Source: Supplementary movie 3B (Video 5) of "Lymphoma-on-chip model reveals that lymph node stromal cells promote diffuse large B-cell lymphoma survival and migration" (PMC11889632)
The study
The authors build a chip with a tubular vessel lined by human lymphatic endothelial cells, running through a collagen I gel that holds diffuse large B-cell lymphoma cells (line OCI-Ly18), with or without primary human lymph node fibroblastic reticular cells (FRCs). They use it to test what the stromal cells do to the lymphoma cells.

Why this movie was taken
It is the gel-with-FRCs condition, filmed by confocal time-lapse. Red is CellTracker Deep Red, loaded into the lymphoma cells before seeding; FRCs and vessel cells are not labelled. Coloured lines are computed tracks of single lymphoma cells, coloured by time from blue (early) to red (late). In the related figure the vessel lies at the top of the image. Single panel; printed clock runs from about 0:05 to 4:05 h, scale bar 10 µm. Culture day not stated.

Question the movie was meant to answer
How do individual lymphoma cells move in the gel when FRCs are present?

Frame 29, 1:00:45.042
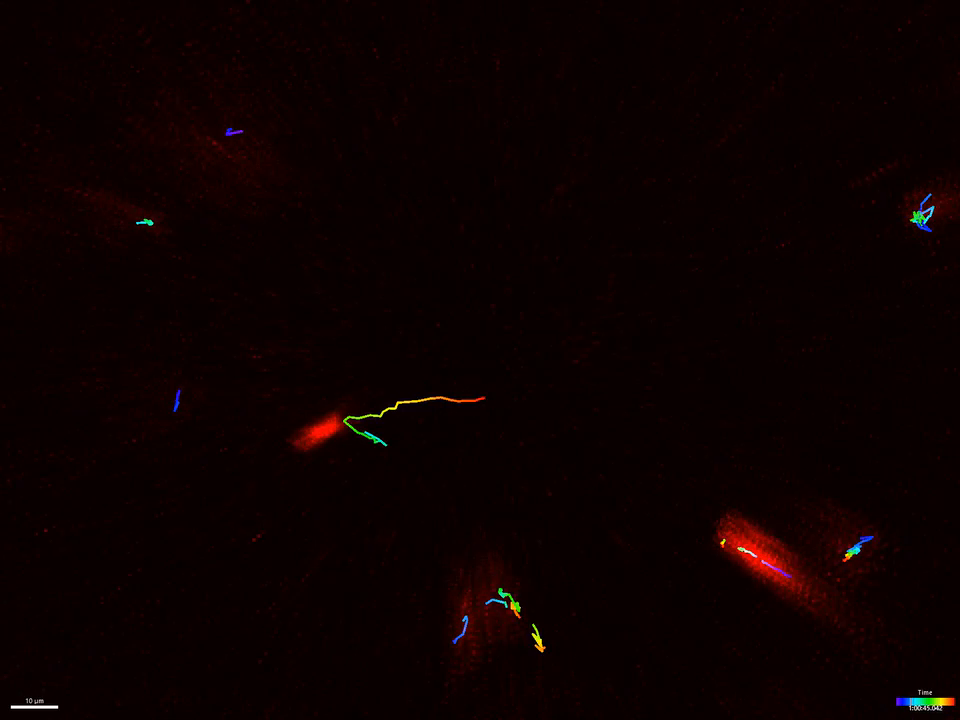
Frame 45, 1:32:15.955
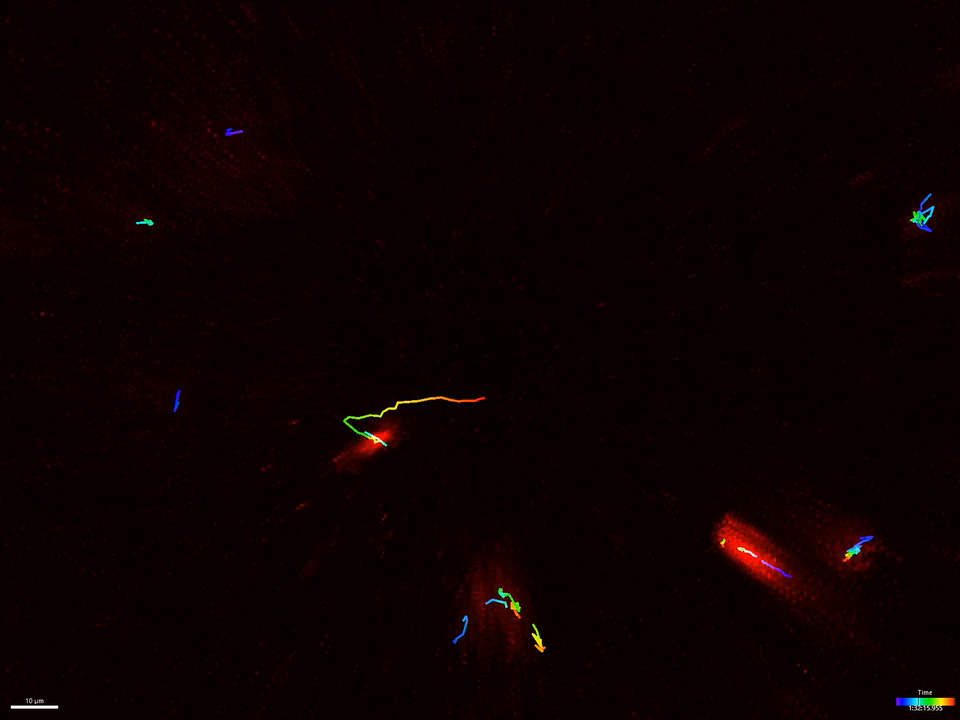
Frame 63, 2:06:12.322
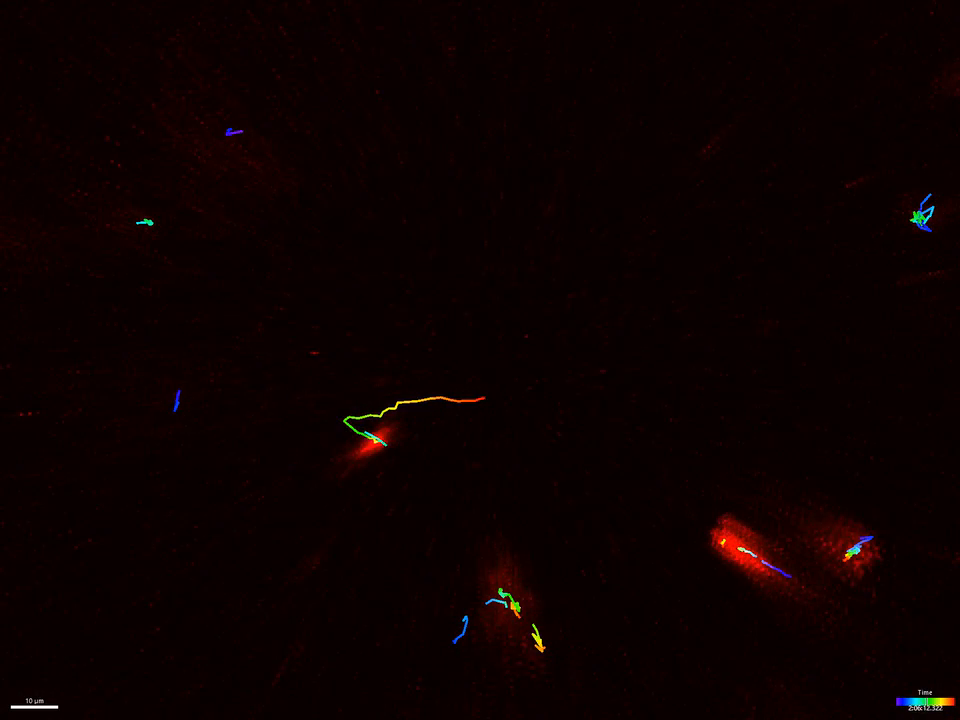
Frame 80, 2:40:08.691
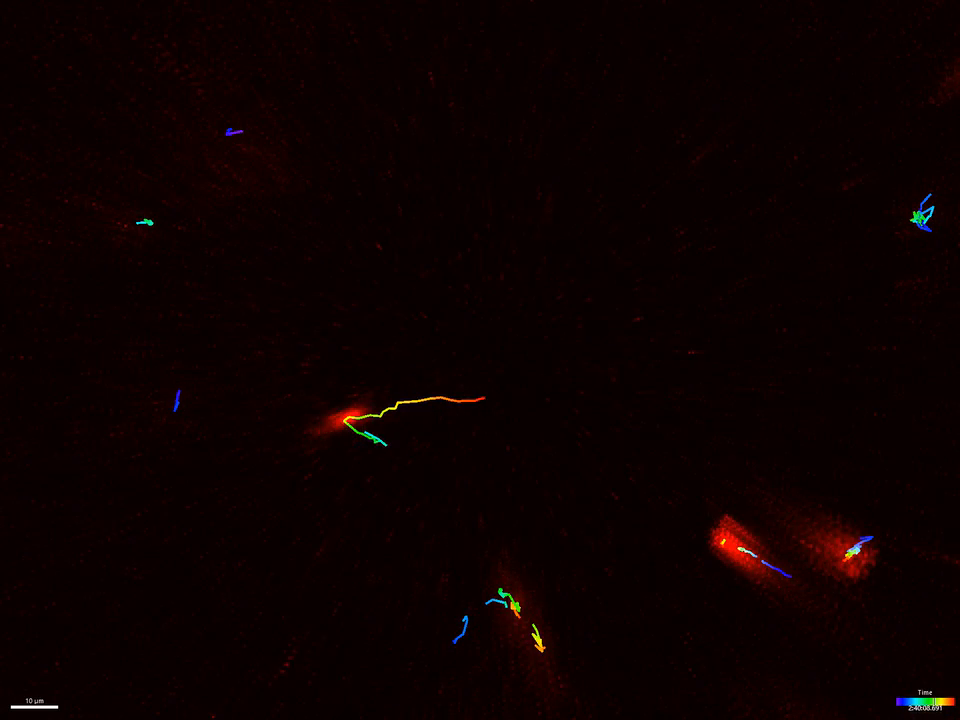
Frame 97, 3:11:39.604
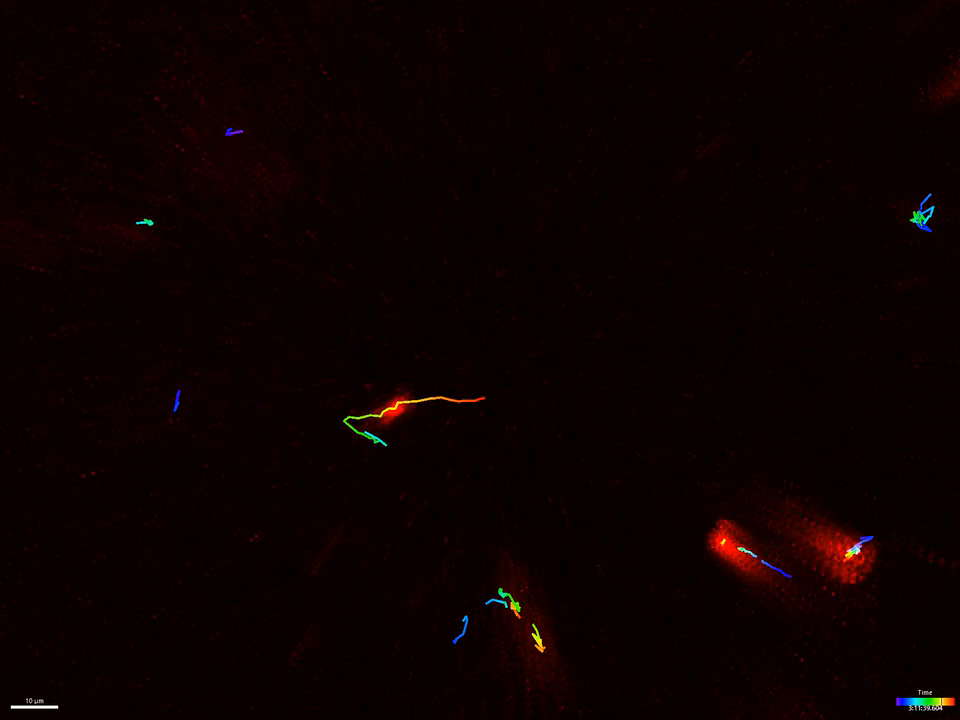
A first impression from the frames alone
One lymphoma cell goes outward, reverses, turns again and then locks into a persistent 30 µm run. Seen: the cell lingers and creeps until about 1:01, moves about 11 µm by 1:32, stalls, backs up about 8 µm to the bend near 2:35, then travels about 30 µm with little turning until 4:05, at 0.3-0.4 µm/min. Its path crosses its own perspective streak, and the strongly labelled cell shows no matching steps, so shared lateral drift does not explain it. Inference: a change from local probing to stable front-rear polarity, perhaps after meeting a path or cue. The reversal and lasting persistence in one cell, while its labelled neighbours mostly stay local, are more informative than the mean speed. It is a single cell.

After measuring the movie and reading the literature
Lymphoma cell's turns coincide with changing fibroblast branches
One lymphoma cell moved out, back and then far sideways in a gel, and the matching transmitted-light movie shows a neighbouring fibroblast's side branch appearing and fading over the same period, though whether the fibroblast caused the turns is untested.

One lymphoma cell in a gel with lymph node fibroblasts creeps, moves out, backs up, then makes a long straight run. This is real, for 1 cell and 1 reversal. I tracked it in the main movie and in the transmitted-light rendering of the same field; the tracks match (R² 0.983) and no step exceeds about a cell width. It goes about 9-13 µm out, 10-12 µm back and 27-31 µm on the run, by a scale bar that is inexact in perspective. Vessel-wall shifts do not follow it.

What causes the turns is not shown. The main movie hides the fibroblast; the companion shows it, and Fig. 4E draws this track inside a fibroblast outline. An oblique branch beside the cell becomes clear at 75-95 min, as the cell moves out, fades as it returns, and is gone at 155 min, when it turns. A second arm is already dark by then, and the run follows beside it. For 30-155 min, cell position and branch darkness move together (r 0.83, p 0.012; step-to-step r 0.56, p 0.005).

Several results count against a tight link. The window was chosen after seeing the movie, and over the whole movie r is -0.27. Other windows correlate as strongly (9 of 240). The cell is no closer to the strand at its true time than when its later positions are used. The branch itself hardly shifts on the return (-4 px, cell -43 px), so being carried is not supported. A second cell travels 25 µm with no visible strand at the time checked.

The first reader's switch from probing to stable polarity is not well supported either: out, back and run all have straightness above 0.9. Only its suggestion of meeting a path or cue gains support. The reversal occurs in 1 of 3 cells with fibroblasts and 0 of 4 without; long travel in 2 of 3 and 0 of 4. One field each, so no group claim.

The paper reports straighter tracks with fibroblasts and overlays this track at the endpoint; I found nothing on the reversal or branch dynamics. Figs. 2, 3 and S1 show fixed cells only. Carcinoma cells running on fibroblast protrusions in collagen are known (PMC6342997). What may be new is a reversal timed to loss of a stromal branch, at 0.18. Labelled fibroblasts, faster imaging and many cells would decide it.

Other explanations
1. Cell-autonomous switch from probing to stable polarity (first reader). For: a longer final run; another cell travels straight with no visible strand. Against: outward and return legs are as straight (0.92-0.98) as the run, so there is no clear jump from wandering to persistence. About 0.25, and raised because the FRC coupling tests were weak. Needs an actin or myosin reporter; cannot be run.

2. Cell is cargo on a retracting branch. Against: branch -4 px against cell -43 px. The shift measure is imperfect (it reads an inserted +12 px as +10) and cannot see shortening along a uniform strand. About 0.1.

3. Gel strain moves FRC and cell together. For: many FRC windows co-vary; wall patches do shift up to 14 px, and the arm shifts +40 px during the run. Against: wall shifts do not follow the cell in sign or size, and the cell's run is 117 px. About 0.08; may contribute to distances.

4. Depth movement or perspective. For: the main track heads toward the estimated vanishing point near (490, 365) and the streak shortens from about 41 to 18 px. Against: the same phases appear in mmc5. Affects distances; below 0.05 for the turns.

5. Two cells joined: below 0.03.

6. The lymphoma cell deforms the FRC: cannot be separated at 5 min; correlation peaks at 0 to -5 min.

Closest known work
Nearest: PMC6342997 (opened, passages), Miyazaki 2019. Same: tumour cells adhere to and migrate on long fibroblast protrusions in 3D collagen, time-lapse; fibroblast as a track, not a traction vehicle. Differs: carcinoma lines, not lymphoma/FRC. Left as new: one lymphoma cell next to an FRC, with a reversal timed to loss of one branch.

PMC10313378 (opened, passages), Apollonio 2023: T and CAR T cell motility along DLBCL-conditioned FRCs in 3D gels, and FRC stretching. Differs: the moving cell is a T cell.

PMC11889632 (source, opened): straighter tracks with FRCs, endpoint overlay of this track.

PMC2933709 and PMC4755752 (abstract openings only): reticular network as lymphocyte path; FRC-derived LPA and T-cell motility.

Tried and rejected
- Carriage by the branch: not supported (-4 px against -43 px).
- Time-shift distance test: against specific coupling.
- Field-wide correlation: not unique to the branch; whole-movie r -0.27.
- First drift test and summed phase correlation can lock to static rendering texture; repeated with low-pass matching. The low-pass test reads a known +12 px as +10.
- My earlier wording 'stationary arm' is withdrawn: the arm shifts about +40 px during the run, against +117 for the cell. My earlier 'second cell beside fibroblasts' is withdrawn: no strand is seen there.
- Outer-branch shift during the run (-44 px) is read after the branch has faded and is not used.
- Horizontal-arm tip tracking too noisy.
- Searches for lymphocytes towed by stromal protrusions gave no direct match (titles and abstracts only).

